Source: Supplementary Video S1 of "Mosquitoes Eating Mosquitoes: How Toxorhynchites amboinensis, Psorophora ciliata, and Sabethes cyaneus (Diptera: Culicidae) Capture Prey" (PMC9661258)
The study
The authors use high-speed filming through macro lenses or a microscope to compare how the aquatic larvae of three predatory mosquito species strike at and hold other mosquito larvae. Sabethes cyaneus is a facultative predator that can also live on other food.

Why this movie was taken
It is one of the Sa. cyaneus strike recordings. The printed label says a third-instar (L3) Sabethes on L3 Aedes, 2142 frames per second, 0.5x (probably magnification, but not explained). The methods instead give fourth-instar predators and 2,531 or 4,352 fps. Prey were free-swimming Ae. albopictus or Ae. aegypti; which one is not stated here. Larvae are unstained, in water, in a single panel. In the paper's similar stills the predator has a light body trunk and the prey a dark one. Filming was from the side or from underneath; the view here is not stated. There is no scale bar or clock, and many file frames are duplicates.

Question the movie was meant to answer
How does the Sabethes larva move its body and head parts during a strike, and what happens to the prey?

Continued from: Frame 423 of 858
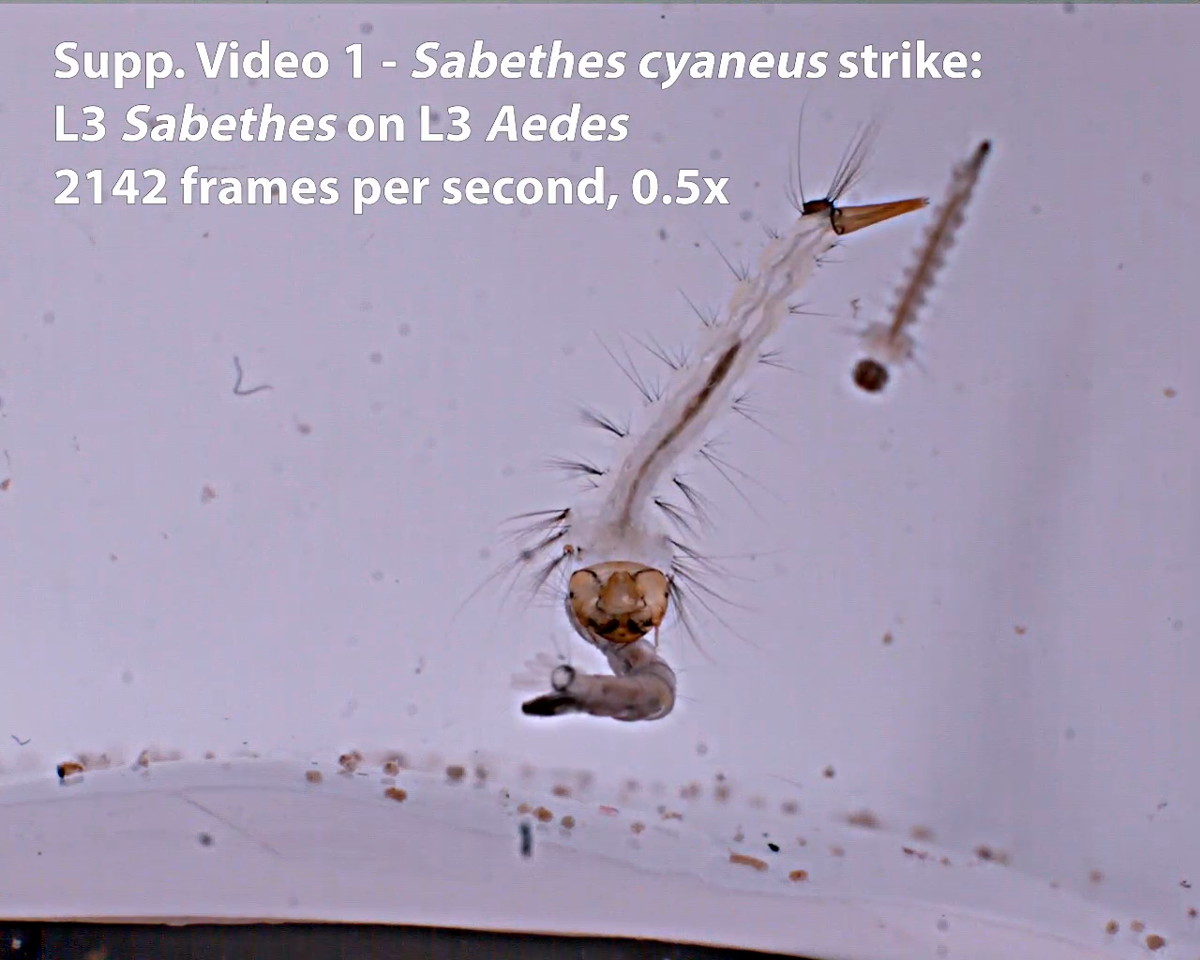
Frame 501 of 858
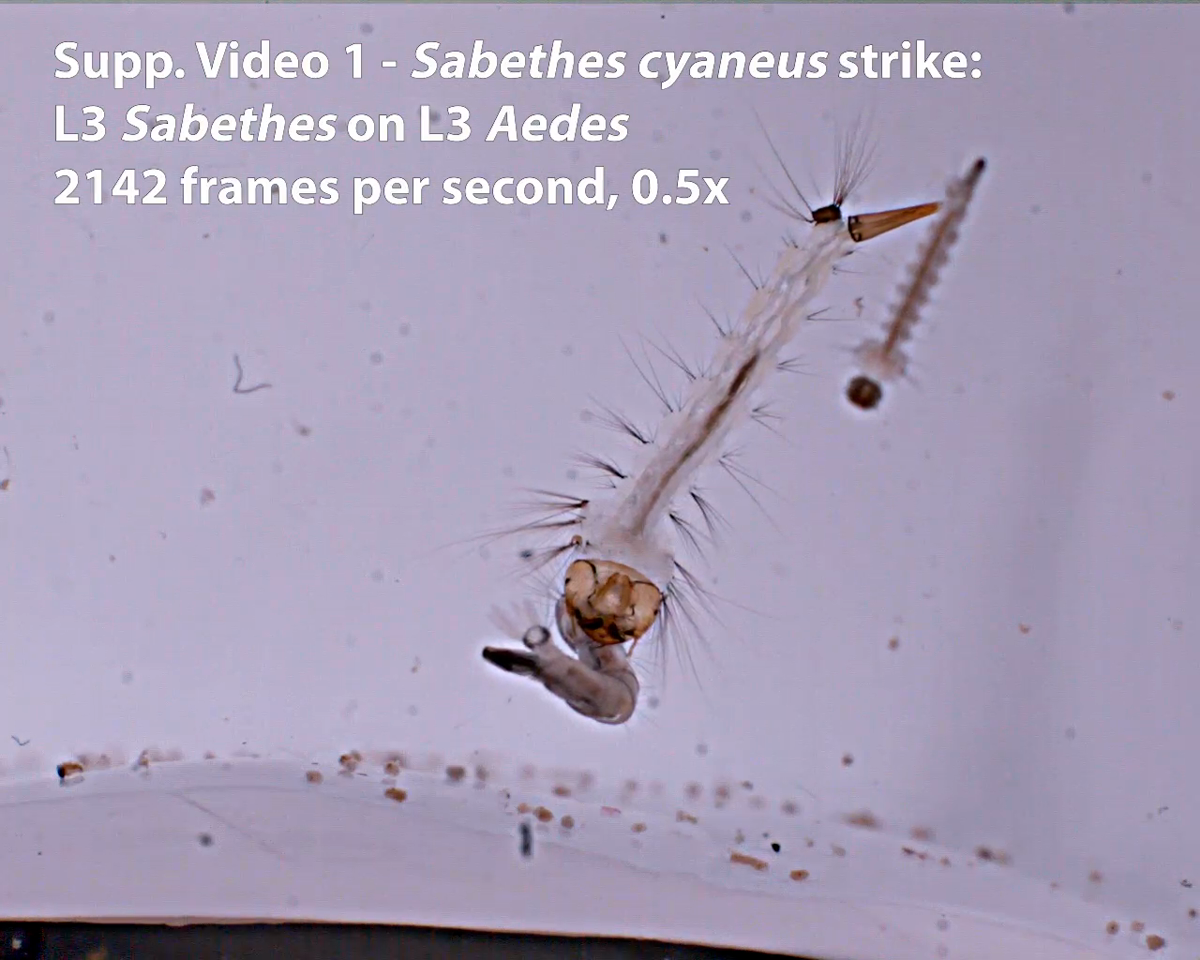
The Sabethes slowly finishes straightening its trunk and keeps the Aedes at its mouth. The last curve leaves its front trunk as the thorax moves into line with the abdomen, and the head turns a further 20 degrees or so, more slowly than before, until its mouth side points more nearly along the body axis. Low, sustained neck and trunk muscle activity or elastic return of the cuticle could drive this. The small tail shift is no larger than the distant larva's, so it may be drift.

The prey's rear abdomen swings the same way by about 25 degrees, only slightly farther than the capsule, bringing its siphon up beside the predator's head while the fold shifts across beneath the mouth. Most of its movement is therefore passive carriage on the turning head. The small excess may be pivoting at the grip, turning by hidden mouthparts, or weak bending. The gradual swing, with no wave along the abdomen, does not look like a swimming stroke. Its front body shows a little more behind the capsule, but feeding remains unseen.

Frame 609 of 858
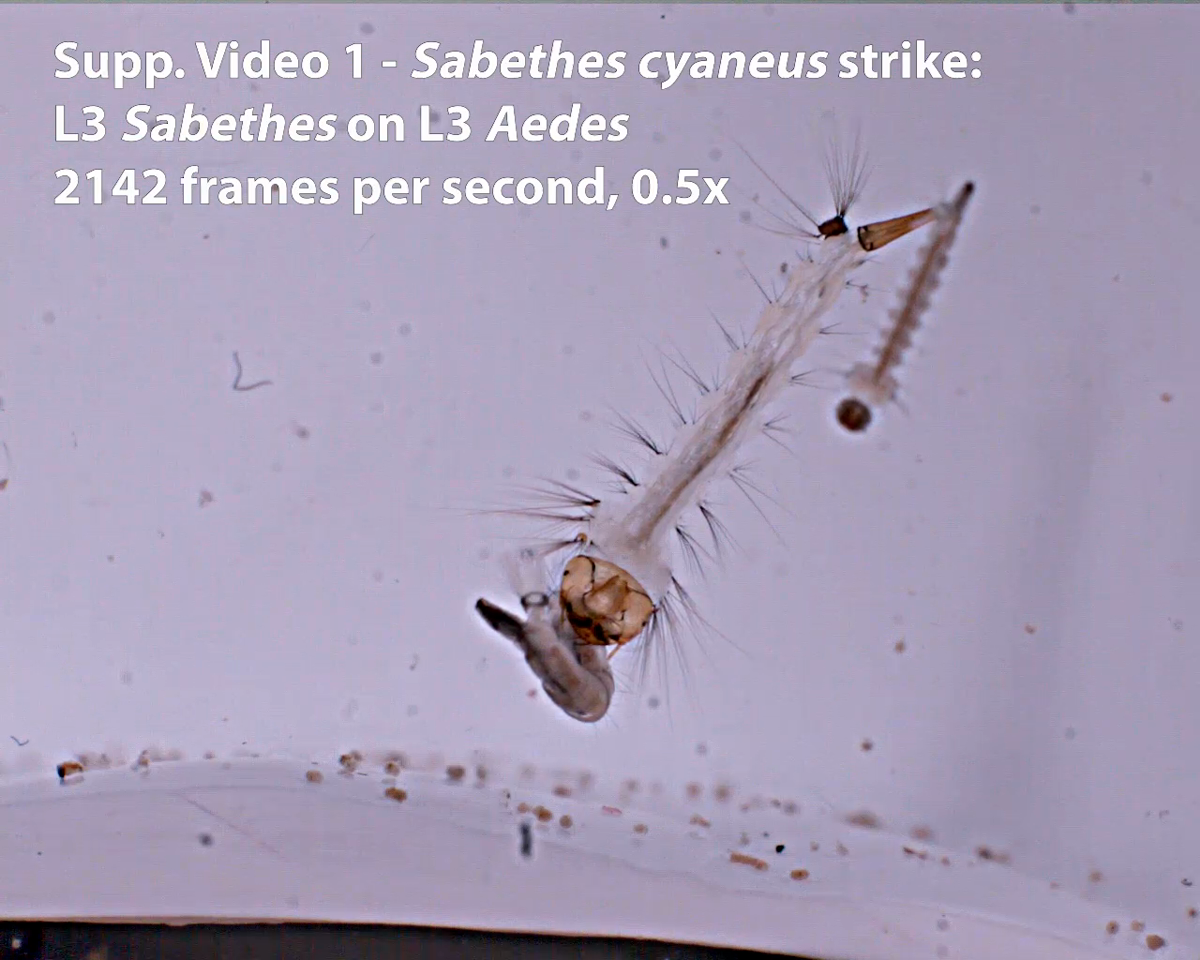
The Sabethes now holds its trunk straight and keeps its grip on the Aedes while its head goes on turning slowly into line with the body. Its siphon is well away from the prey, so holding on needs only the mouthparts, probably with steady jaw and neck muscle tension rather than a whole-body effort.

The prey's doubled rear abdomen keeps turning slowly in the same direction as before. Its siphon and anal segment swing up along the side of the predator's head, while the fold slips back across beneath the mouth. The capsule turns about 13 degrees and the prey about 16, so nearly all of the prey's movement is accounted for by the head that carries it. With no bending wave along the abdomen, this is most likely passive; hidden mandibles and maxillae could add a little repositioning, but no chewing or wound is visible.

The distant larva moves down toward the debris without bending, more than the predator's tail shifts. It is probably drifting or sinking, and shows no alarm response.

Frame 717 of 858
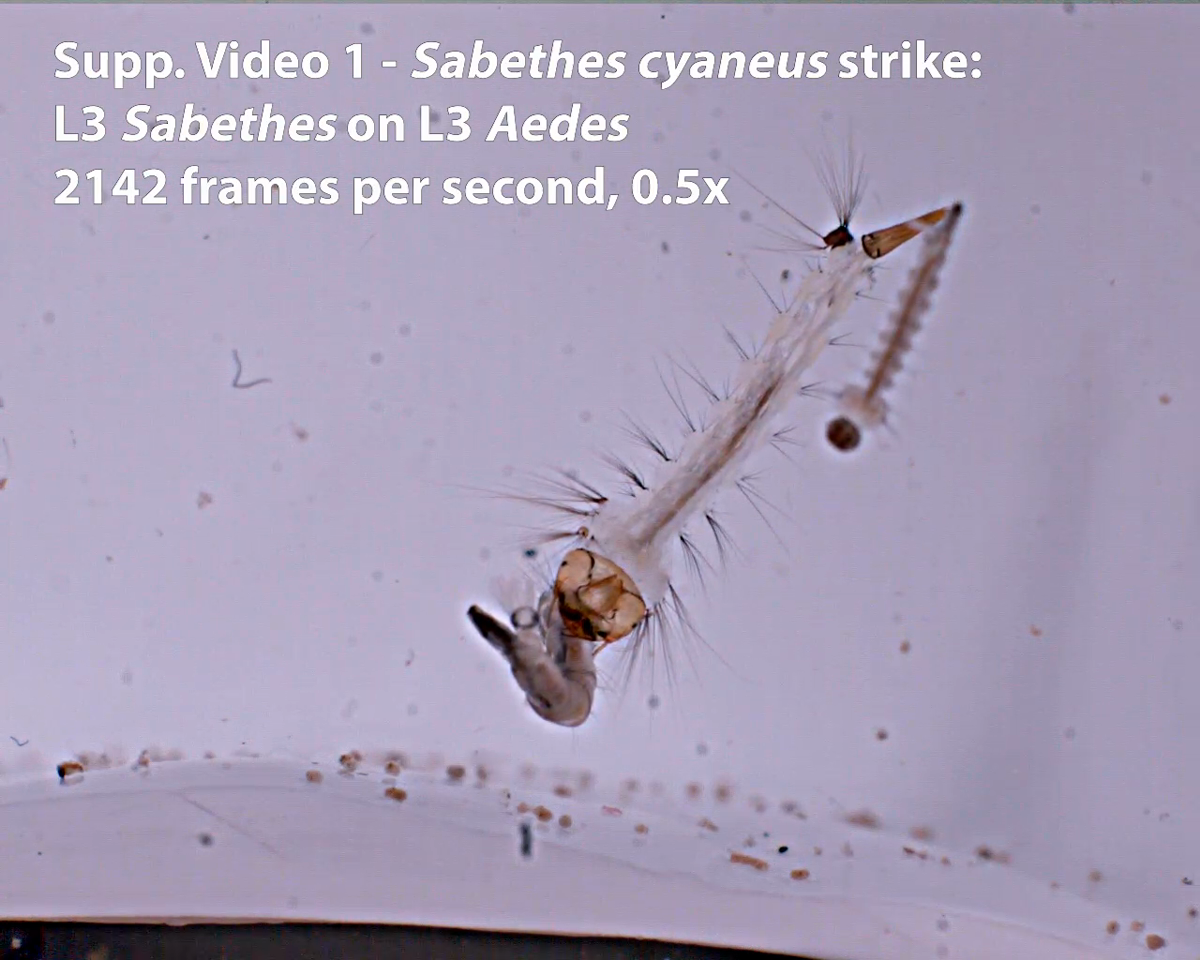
The Sabethes keeps its hold on the Aedes, and the prey's slow turn about the mouth stops. The predator's trunk stays straight and its siphon plays no part, so the mouthparts alone still bear the prey, probably through sustained jaw-muscle tension. The capsule itself still turns a little, by roughly 7 degrees.

The prey's rear abdomen keeps the same angle while its fold and anal segment shift slightly away from the capsule, uncovering a little more of the front body between them. Head and prey therefore no longer turn together: the grip may allow some pivoting, the head or mouthparts may be slowly easing the prey outward, or leftover water movement may be dying away. The Aedes makes no bending stroke; whether it is injured, exhausted or only quiet is still unknown, and no piercing or feeding can be seen.

The distant larva keeps sinking or drifting toward the debris without bending, and the predator's tail settles slightly too, so some of these small shifts probably reflect drift.

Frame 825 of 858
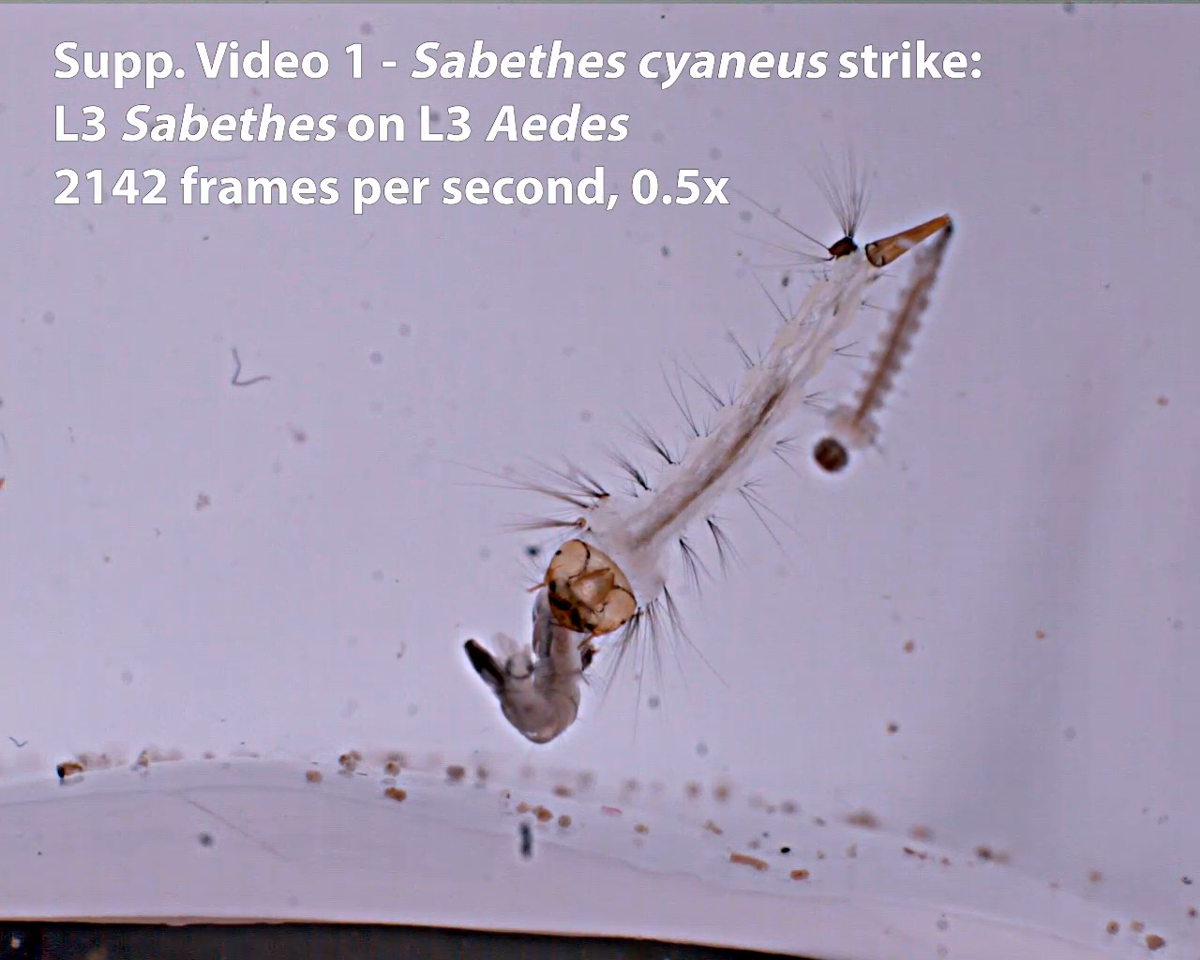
The Sabethes keeps the Aedes at its mouth with a straight trunk, and its head capsule turns and tips slowly on the neck, by another 8 degrees or so, bringing the dark mouthpart edge more into view. Thin projections now show on both sides of the mouth end. Because they are paired and a similar pair is visible before the strike, they are more likely antennae than maxillae. A small dark structure emerges beside the prey's front body and then stays beside it as both move away from the capsule; it could be part of the prey's head or a predator mouthpart.

The prey's fold moves farther from the capsule, exposing more front body. Its rear abdomen looks shorter and rounder as the anal segment slips down between siphon and fold, so it is probably rolling or bending in depth. The prey is thus being displaced rather than merely coming to rest: slow repositioning by neck and mouthparts, or weak prey bending, seem equally plausible. The movement is gradual, unlike a swimming stroke, and neither escape nor feeding is visible. The distant larva keeps drifting downward without bending.

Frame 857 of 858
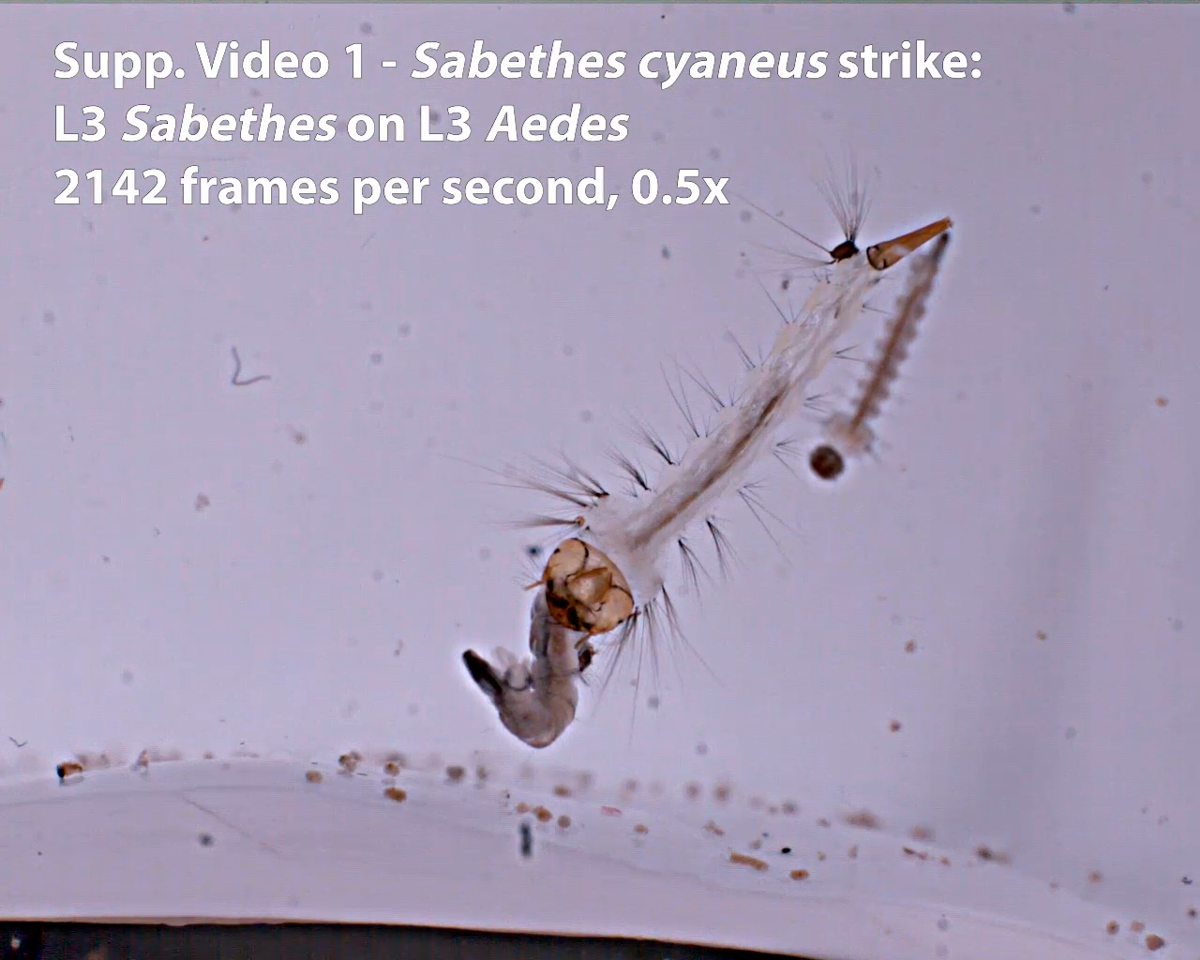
The Sabethes keeps its mouthpart grip to the end of the movie, with its head capsule almost at rest: the slow turn seen before has nearly stopped, and trunk and siphon stay straight and uninvolved. The thin projections beside the mouth, probably antennae, keep almost the same length and angle, so nothing shows them gripping or moving the prey, and no chewing is visible.

The Aedes stays folded, its bend easing slightly farther from the capsule without any swimming stroke. The small dark structure beside its front body moves away from the capsule along with the fold, which weakly favours a part of the prey. The distant larva only drifts.

The movie therefore supports capture by a whole-body curl, with the siphon probably sweeping the prey to the mouth and the mouthparts then retaining it. Piercing, feeding and the prey's death are not shown.

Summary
A Sabethes larva captured a swimming Aedes by curling its whole body. Times are frame numbers, because duplicated frames and the uncertain frame rate prevent conversion to real time. The Aedes moved first, bending into a C by frame 77, closing its curl near 97 and coming among the predator's lateral setae by 113. As it came to lie across the trunk, from about 117–131, the predator's head rolled and tilted, its thorax shifted and its tail reversed its drift and drew headward. The siphon began to swing at 171–175 and the trunk to arch at 177–183. Flank muscles probably shortened against pressurised body fluid, drawing head and tail together. By 209 the prey's abdomen was trapped between head and siphon. The Aedes thrashed around 247 but stayed at the mouth. From about 247 to 283 the siphon withdrew while the prey remained, so mandibles or maxillae almost certainly took over. The trunk straightened by about 501, while the head turned steadily and carried the folded prey round with it. After about 609 the prey stopped turning with the head and eased slightly away from it. The distant larva only drifted.

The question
The movie answers this partly. It clearly shows the body movement: slow head tilt and tail draw (from 117–131), siphon swing and trunk arch (171–187), head swinging inward (187–195), closure around the prey (209), then uncurling (283–501). The siphon probably sweeps the prey toward the mouth, because prey and siphon travel together at 195–209, although displaced water could contribute. The head parts are less clear: a stout amber projection, probably an opened maxilla, shows at 185–187 and nears the prey at 195, but the bite is hidden. The prey is folded, struggles without freeing itself (247), and is retained after siphon release (283–857). Piercing, feeding and death are not shown. Three companion recordings (Supplementary Videos 2–4) also show a whole-body curl around the prey, so this strike is not an isolated case, but four clips cannot show how often it is used or succeeds.

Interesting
First, the prey's own swimming stroke brings it to the predator's setae and trunk, and the first clear response follows as the prey reaches the trunk (113–131). Water movement or touch may trigger it. The order is clear but the cause is a guess; moving a probe or water jet near intact and trimmed setae would test it.

Second, the siphon looks short at frame 1 but more than doubles its apparent length between 171 and 187. It probably rests tipped out of the plane of view and swings through depth as the strike launches. The strike also carries the predator's head away from the debris by roughly 40% of its trunk length, while the distant larva drifts toward it, so drift is unlikely to explain the shift. Two-camera tracking and strikes without prey would show how much is siphon swing, body roll or thrust.

Third, the Aedes shows no clear swimming stroke after about 283 while remaining doubled over, and until about 609 it mostly turns with the predator's head. Injury, exhaustion, restraint or a pause could explain this; quiescence is fairly clear, its cause unknown. Removing prey at set times, checking swimming and wounds, and comparing them with mechanically clamped larvae would help.

